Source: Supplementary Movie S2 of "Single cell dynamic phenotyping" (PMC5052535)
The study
The authors develop a workflow for imaging, tracking and filtering live single cells in cultured cancer lines, including a score meant to flag tracks with segmentation or tracking errors.

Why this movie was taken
It belongs to the cell motility benchmarking. PC3 cells (human prostate cancer line) were stained with the far-red nuclear dye DRAQ5 (gray) and imaged in widefield fluorescence with a 20x objective on an Operetta system. Red marks the nuclei as segmented by the Imaris surface-tracking routine; it is software overlay, not a fluorescent signal. White numbers in the first frame are cell IDs. Single panel, one field of a 96-well plate. No drug treatment is stated for this movie. The paper gives one image per minute for 30 min, with the motility analysis using minutes 6 to 30; the file has 44 frames and no printed clock, so how frames map to time is unsure. No scale bar. Companion movies use two other programs; the lack of position dots fits this one, but the identification rests mainly on the file label.

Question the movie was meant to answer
Judged by eye, how well do the software outlines follow each nucleus over time?

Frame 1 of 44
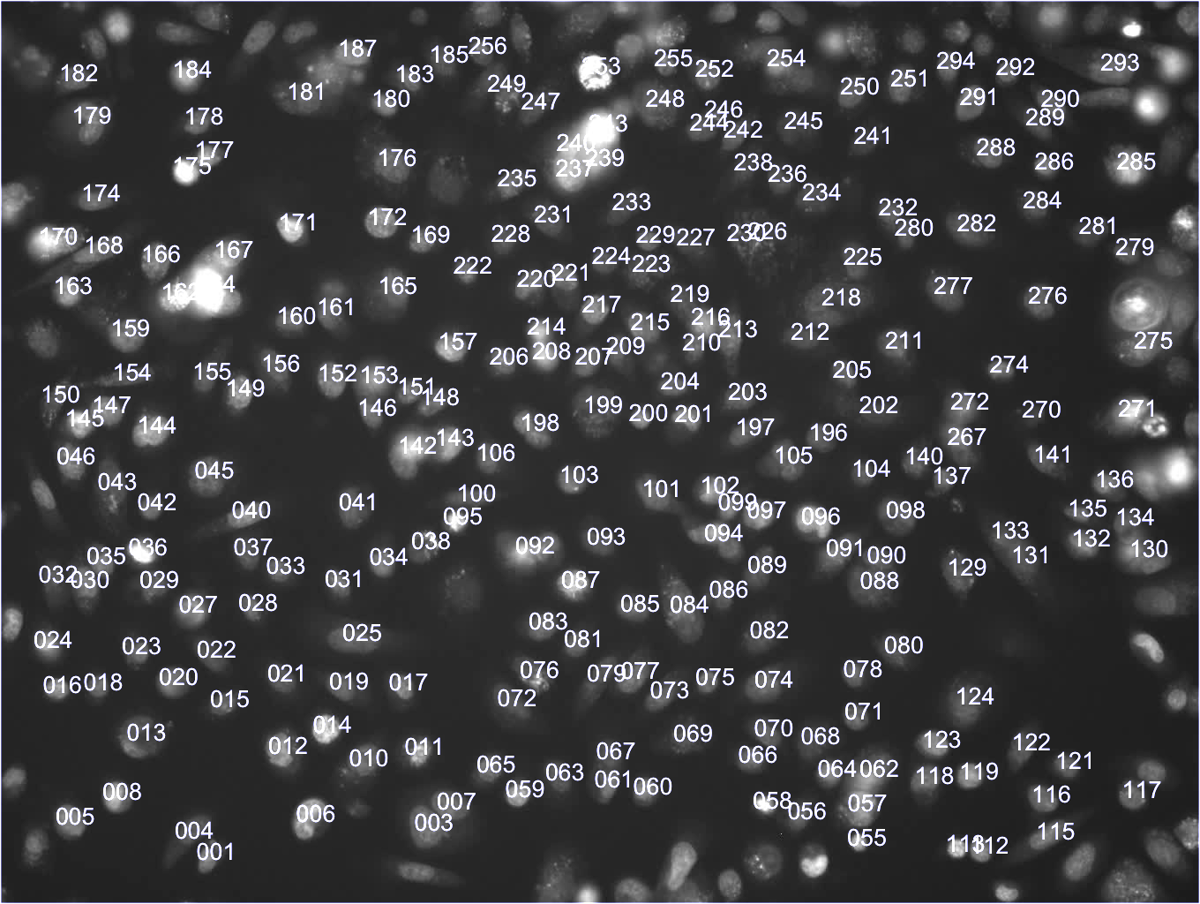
PC3 cells, an adherent and migratory human prostate cancer line, are spread across the well floor as separate individuals rather than a closed sheet, with dark cell-free gaps between many nuclei. DRAQ5 enters living cells and binds DNA, so each nucleus serves as a marker for its cell. As a PC3 cell crawls, actin-driven protrusion and actomyosin contraction, coupled through the cytoskeleton, carry the nucleus along; nuclear displacement therefore reports motility, though a nucleus can also shift or turn inside a stationary cell. The experiment asks whether software can keep each nucleus's identity over minutes, when most steps should be short relative to the spacing between cells.

The population is heterogeneous at the start. Most nuclei are smooth ovals, consistent with interphase, while some cells are spindle-shaped, as near 168 and 040, where weak cytoplasmic staining reveals the tapered body. A few very bright, compact objects, such as 175 and the cluster at 162–167, are probably rounded mitotic cells, dying cells with condensed chromatin, or piled-up cells; one frame cannot separate these. Dim, speckled cells may be stressed or poorly stained. Such crowded or faint nuclei should be hardest to follow. Motion and outline accuracy cannot yet be judged.

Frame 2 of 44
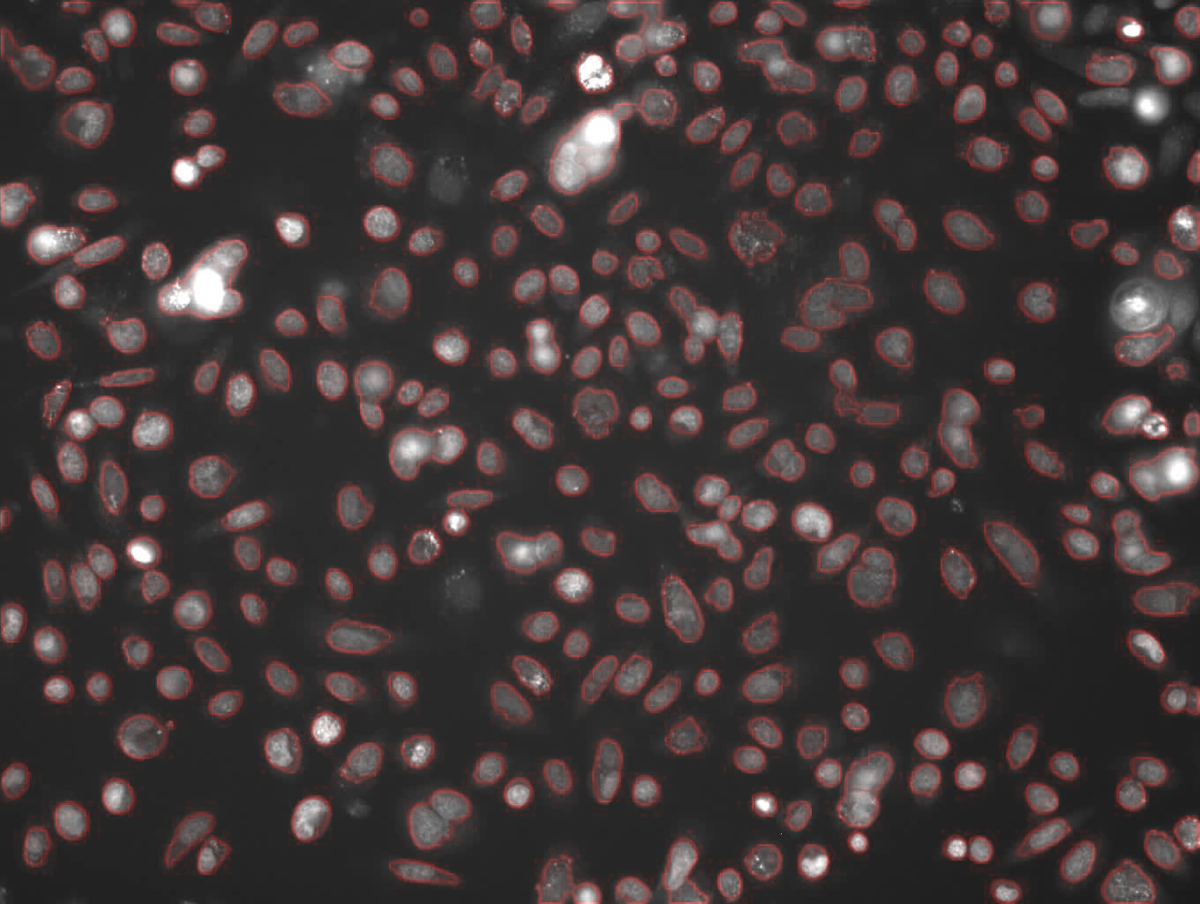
The PC3 cells have had no time to move: frame 2 appears to show the same moment as frame 1, with outlines in place of labels, so the unchanged positions of nuclei such as 175 and 036 say nothing about how fast they crawl. What is new is the view of nuclear shape.

Most nuclei are smooth ovals closely followed by their contours, but several are notched or lobed, like 096 and 276. Such irregularity is common in cancer nuclei and could reflect altered lamina, mechanical deformation or overlapping nuclei. Where cells touch or overlap, one perimeter encloses several numbered nuclei, as at 267/272 and around 216; internal boundaries may simply not be drawn, so this alone does not prove a merge. The granular object at 226/230 lacks a clear nuclear edge and is probably a degenerating cell or one with dye in vesicles; its two IDs suggest over-splitting. Some dim, blurred nuclei, such as the one right of 176, remain unoutlined, probably because they lie out of focus.

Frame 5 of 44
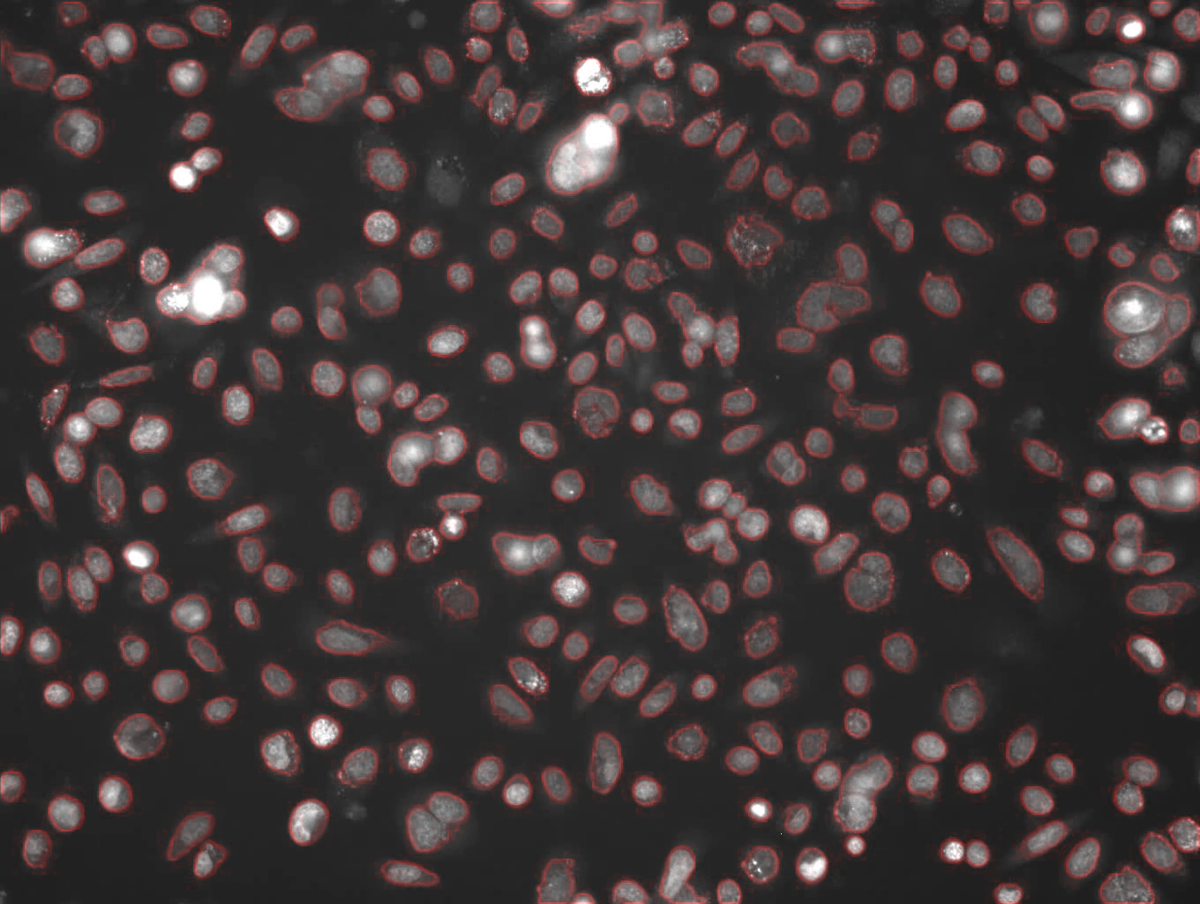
The PC3 cells are only creeping over these roughly three minutes. The largest movement is shared: the whole field shifts together by about 0.14 of a nuclear width, which is stage or plate drift rather than migration. Relative to its neighbours the median nucleus moves about 0.1 width, and only one in ten moves more than about a quarter, as expected of slow adherent crawling with a faster minority. A few nuclei change shape more than position: one near the right edge goes from elongated to blunt and triangular, probably because it rotates or is squeezed by cytoskeletal forces.

Changes in depth also matter. A dim nucleus left of centre sharpens and gains an outline by frame 4, and a haze against the upper end of nucleus 161 tightens into a small pale nucleus by frame 3. Conversely, a small body right of centre blurs and loses its outline at frame 5. Opposite changes argue against a uniform focus shift alone; individual cells or loosely attached fragments are probably rising or settling, though refocusing over an uneven layer could contribute.

The large ringed cell at the right edge, probably rounded, stays put yet is unoutlined at frame 2 and outlined with its neighbours from frame 3. That is a detection change, not a cell arriving or cells fusing.

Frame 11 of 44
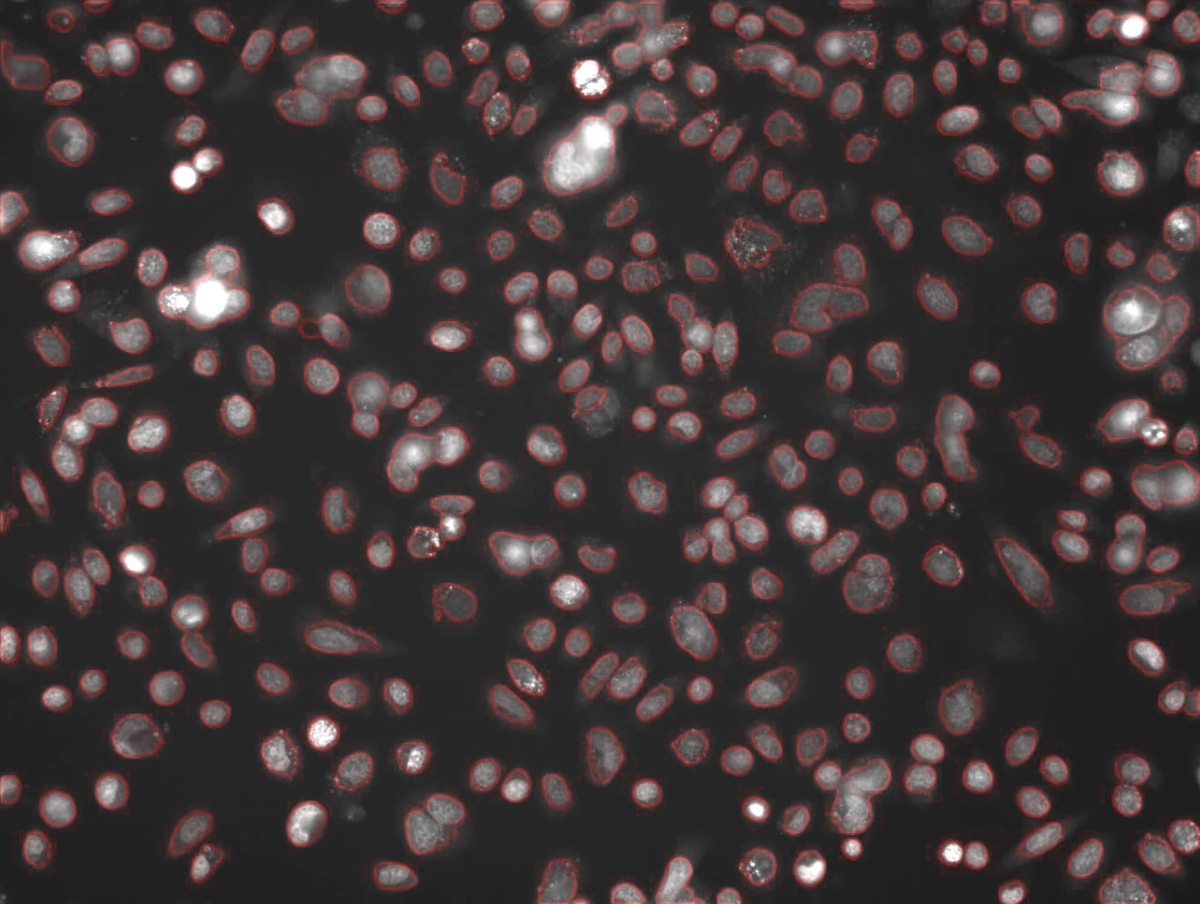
The PC3 cells keep crawling at their own pace and in their own directions. The shared drift has nearly halved, so it cannot explain the large oval nucleus below centre, which advances by about a quarter of its length while neighbours barely move. The nuclei of a small central cluster also shift relative to one another, probably as each cell protrudes and contracts separately. The bright nucleus 175 stays compact, but its touching partner takes on more DRAQ5 signal without shrinking or showing anaphase, which could mean chromatin condensation or easier dye entry.

Left of centre, the small pale nucleus resting against the upper end of a neighbour fades to a haze by frames 10–11. From frame 6 each picture is shown twice and the second showing carries the next picture's outlines, so the loop on the neighbour's other side at frame 11 is probably not a tracking error but a sign that this cell is already moving round it. A loosely attached cell rolling or lifting would do this; crawling would not normally be so quick.

Nuclei with weak DRAQ5 signal stay in place while their outlines come and go. One left of centre loses its contour at frames 7–8 and then regains it, and another further up gains one from frame 7, so these hover near the detection threshold. The small body right of centre is outlined again. A large central nucleus is only partly outlined.

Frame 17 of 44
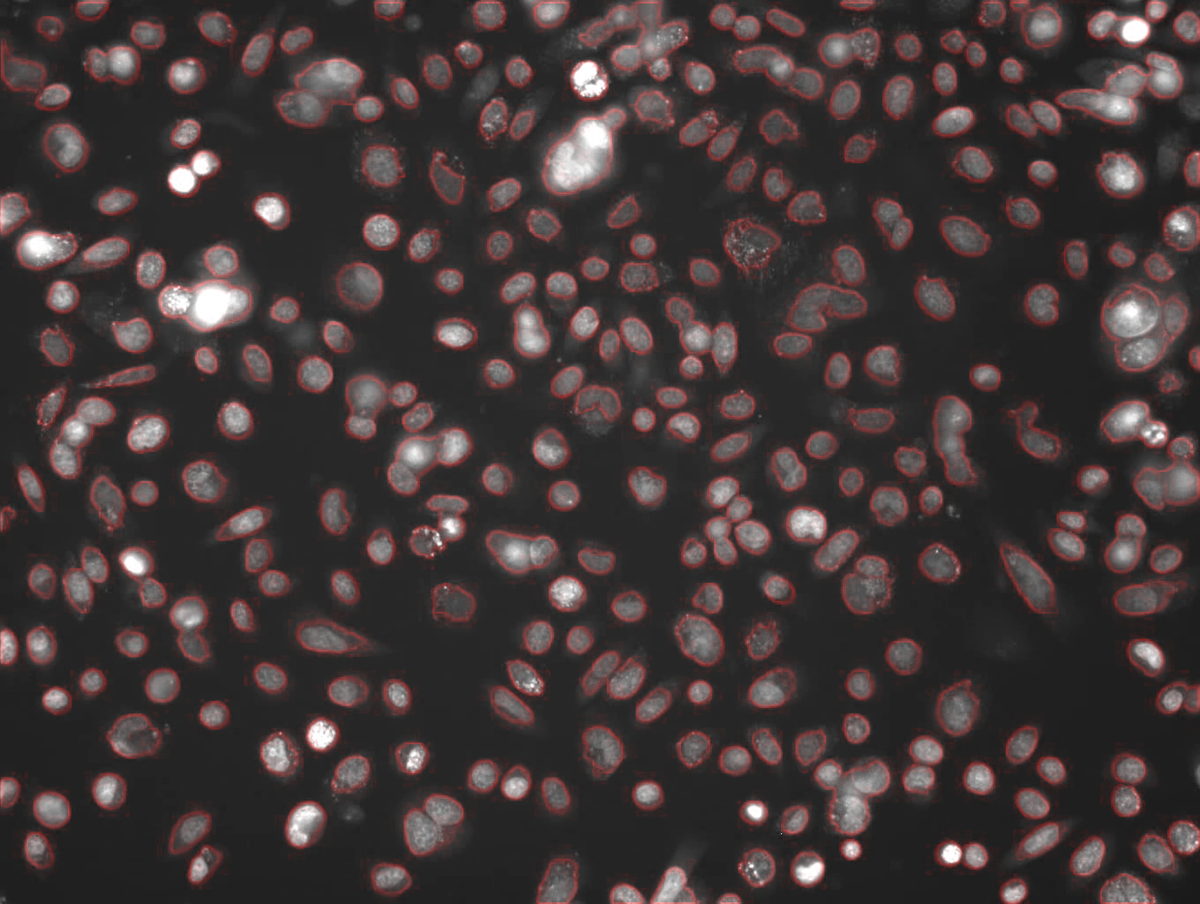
One PC3 cell now moves far faster than crawling. Left of centre, the small pale nucleus that rested on the upper end of its neighbour reappears on the other side by frame 12, having travelled about a full nuclear width in one picture interval, roughly a minute. It is separate at frame 14 and then spreads into a haze by frame 16, while its neighbours stay sharp. The speed and the defocus suggest a loosely attached cell rolling over its neighbour and lifting off the layer; its outline disappears because the cell leaves focus, not because it dies.

The attached cells are still crawling independently, the median nucleus moving less than a tenth of its width over these three minutes, and contacts change. The nucleus above the brightest cluster pulls clear and has its own contour from frame 13. Below centre, a large oval nucleus draws away from the small one it touched, while on the lower left another nucleus edges up against its neighbour. Each cell is probably pulling on its own adhesions, so contours split or join without division or fusion.

A dim nucleus near the top loses its outline while remaining visible. The touching partner of bright 175 keeps gaining DRAQ5 signal, now about 1.6 times its starting value, but neither shows mitotic progression.

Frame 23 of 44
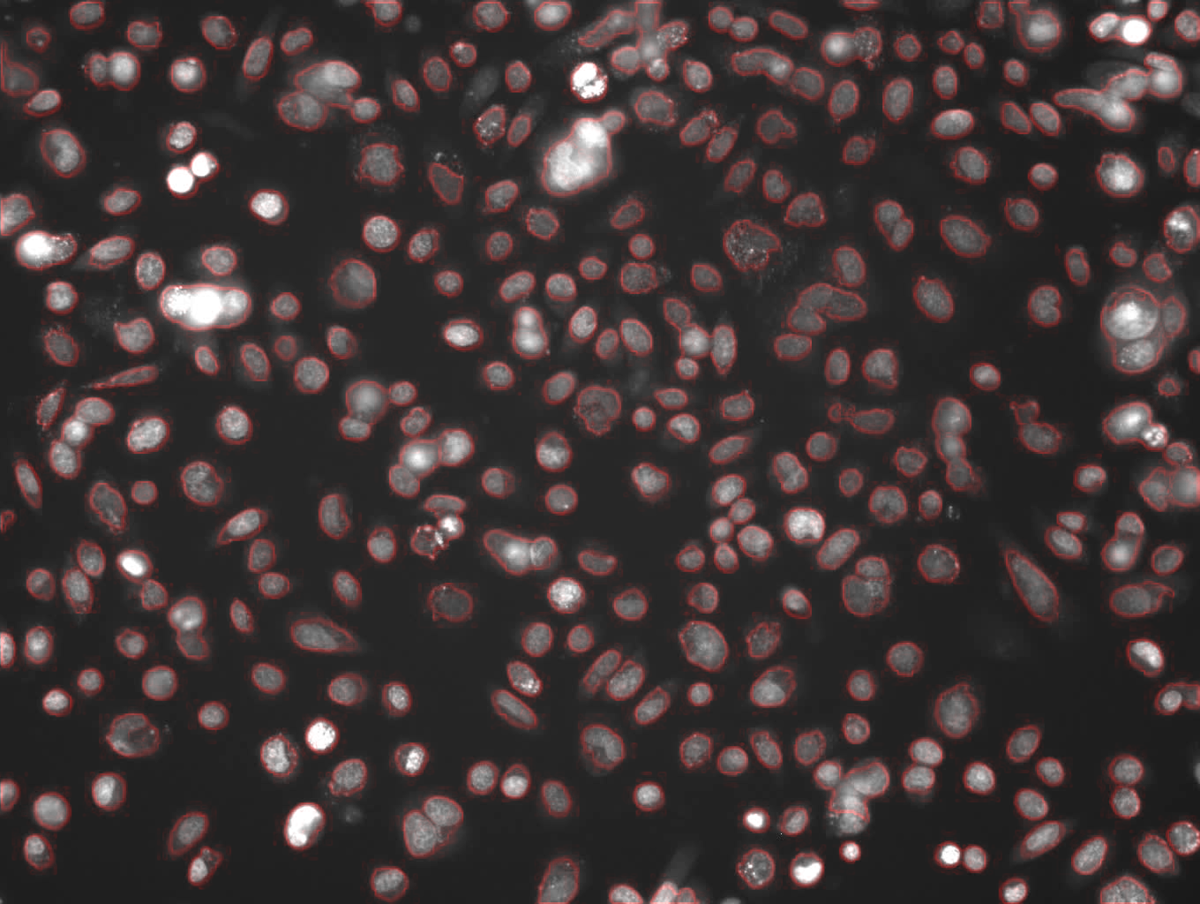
The displaced small PC3 cell right of and below the brightest cluster returns to focus. Its haze tightens into a small nucleus in the picture at frame 22, where it stays outlined at frame 23 (its outline is drawn one frame early, at 21). Because its neighbours stay equally sharp, a whole-field focus shift is unlikely; after rolling off its neighbour and lifting, the cell has probably settled back toward the layer, about two nuclear widths from where it started.

Attached cells creep slowly, but one small round nucleus below centre sets off at almost a nuclear width in three minutes, showing how uneven motility is between cells. On the lower left, a kidney-shaped nucleus brightens strongly into a smooth crescent filling one side of its contour, while most nuclei hardly change. Condensed chromatin or a sudden rise in dye entry, both common in dying cells, could explain this.

Elsewhere, contours change more than the cells do. The large central nucleus is fully outlined again, and the contour of a dim nucleus in the upper left now excludes nearby granules, perhaps dye-filled vesicles in the cytoplasm. Right of centre, a hooked outline splits in two without visible chromosome separation, so this is resegmentation rather than division.

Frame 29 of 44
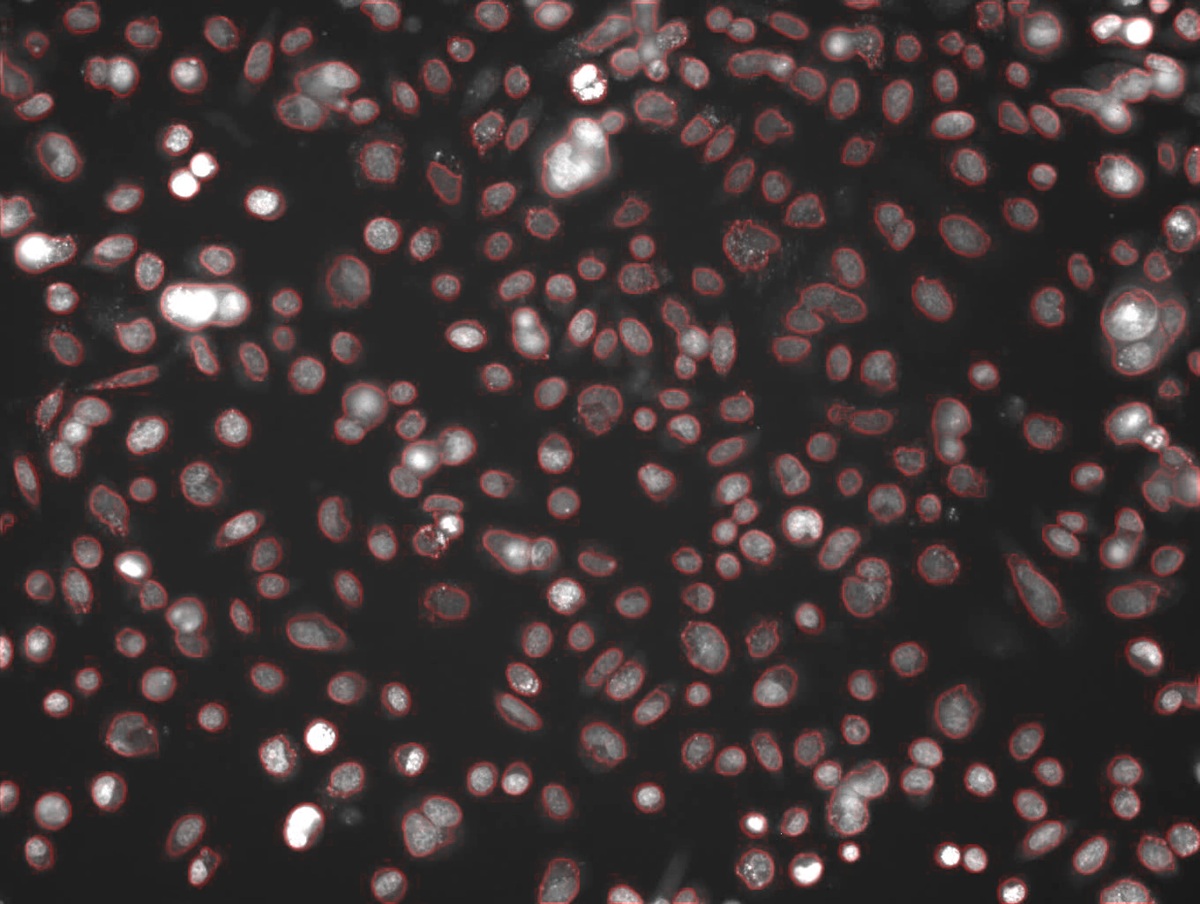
The PC3 cells keep migrating individually, and some crowded neighbours pull apart. Right of centre, the lower nucleus in a vertical chain separates from those above. A dark gap and separate contours by frame 29 suggest a broken contact or sliding cells, not division, as no chromosome segregation appears. Further down, the small fast nucleus covers about another three quarters of its width in three minutes and becomes rounder, probably as the cell crawls on and the nucleus turns or relaxes; most others move under a tenth of a width.

Beneath the brightest cluster, a small nucleus lengthens toward the cluster from about frame 26. Traction or confinement could stretch it, but the contour may partly follow weak cytoplasmic signal.

The small body near the right-hand nucleus with the hooked outline blurs and loses its contour late in the interval, while neighbours remain sharp. That favours local movement in depth over threshold flicker alone. The nucleus that tightened beside the bright cluster stays outlined, consistent with settling.

The compact bright nuclei show no anaphase, but the set is growing: the dimmer of a touching pair at the lower edge starts to gain DRAQ5 signal after staying level, as does a nucleus near the lower left corner. Such separate onsets point to a change inside each cell rather than in the illumination.

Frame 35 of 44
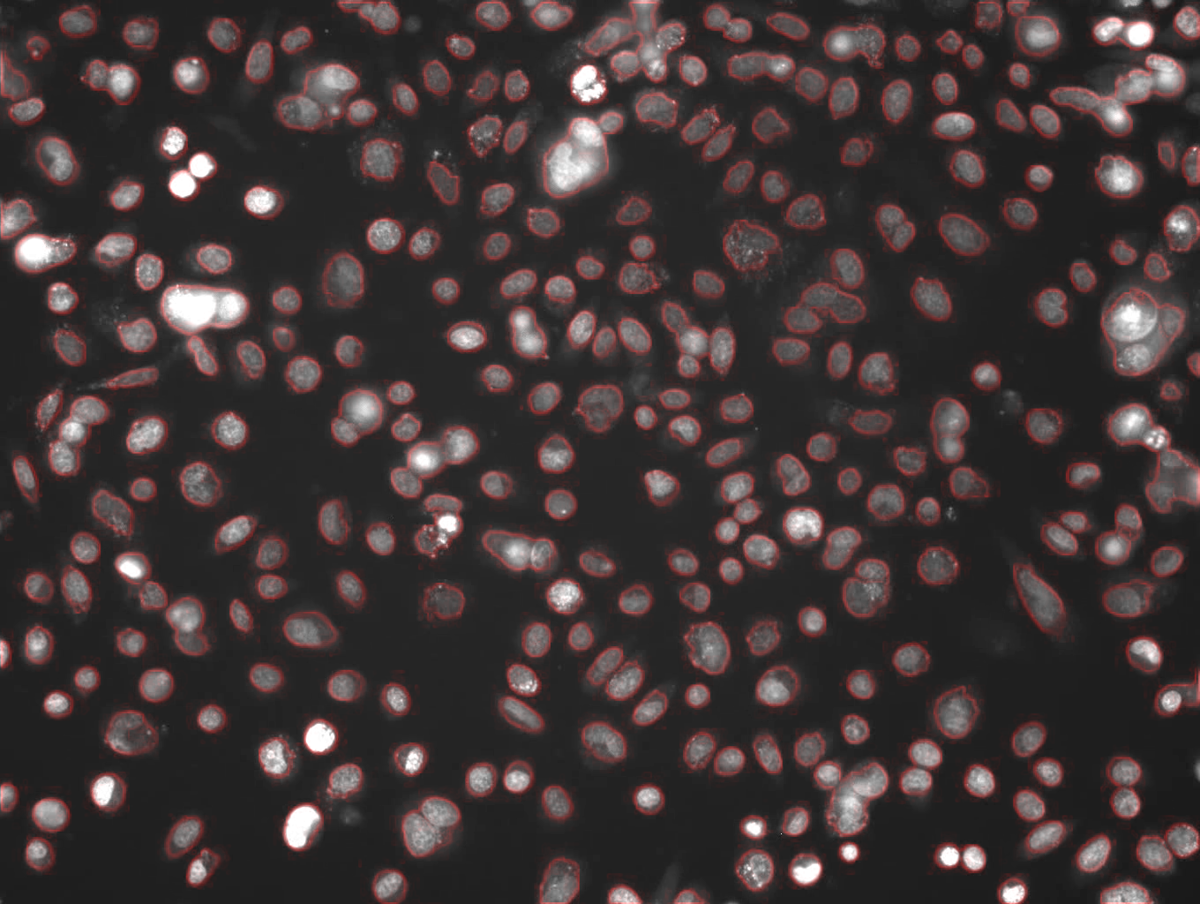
The PC3 cells still make small, uncoordinated movements, but several nuclei now change state. The third member of the bright triplet reaches about 2.5 times its starting DRAQ5 signal and turns coarsely clumped, the dimmer partner of the pair at the lower edge keeps brightening, and one near the lower left corner becomes a bright half-disc. Each brightens in place without chromosome separation. Condensation or easier dye entry in failing cells would fit; so could slow or arrested mitosis, since a PC3 mitosis filmed in other work took about an hour from rounding to division (PMC8718804).

The narrow cell below and left of the brightest cluster creeps a little toward it. Its contour shortens at the tapered far end while the faint tail stays visible, so the software was probably including weak DRAQ5 signal from a trailing process rather than nucleus alone; retraction of the rear could add to this. The long nucleus on the lower right slides along its own axis, as expected of an elongated cell crawling along its length, while the large pale nucleus right of the cluster shifts only slightly and its edge changes shape.

The small nucleus beside the cluster holds its place and is still outlined at the end, so a settled cell remains plausible. A dim, speckled nucleus near the top gains a contour while barely moving, so this is probably a detection change.

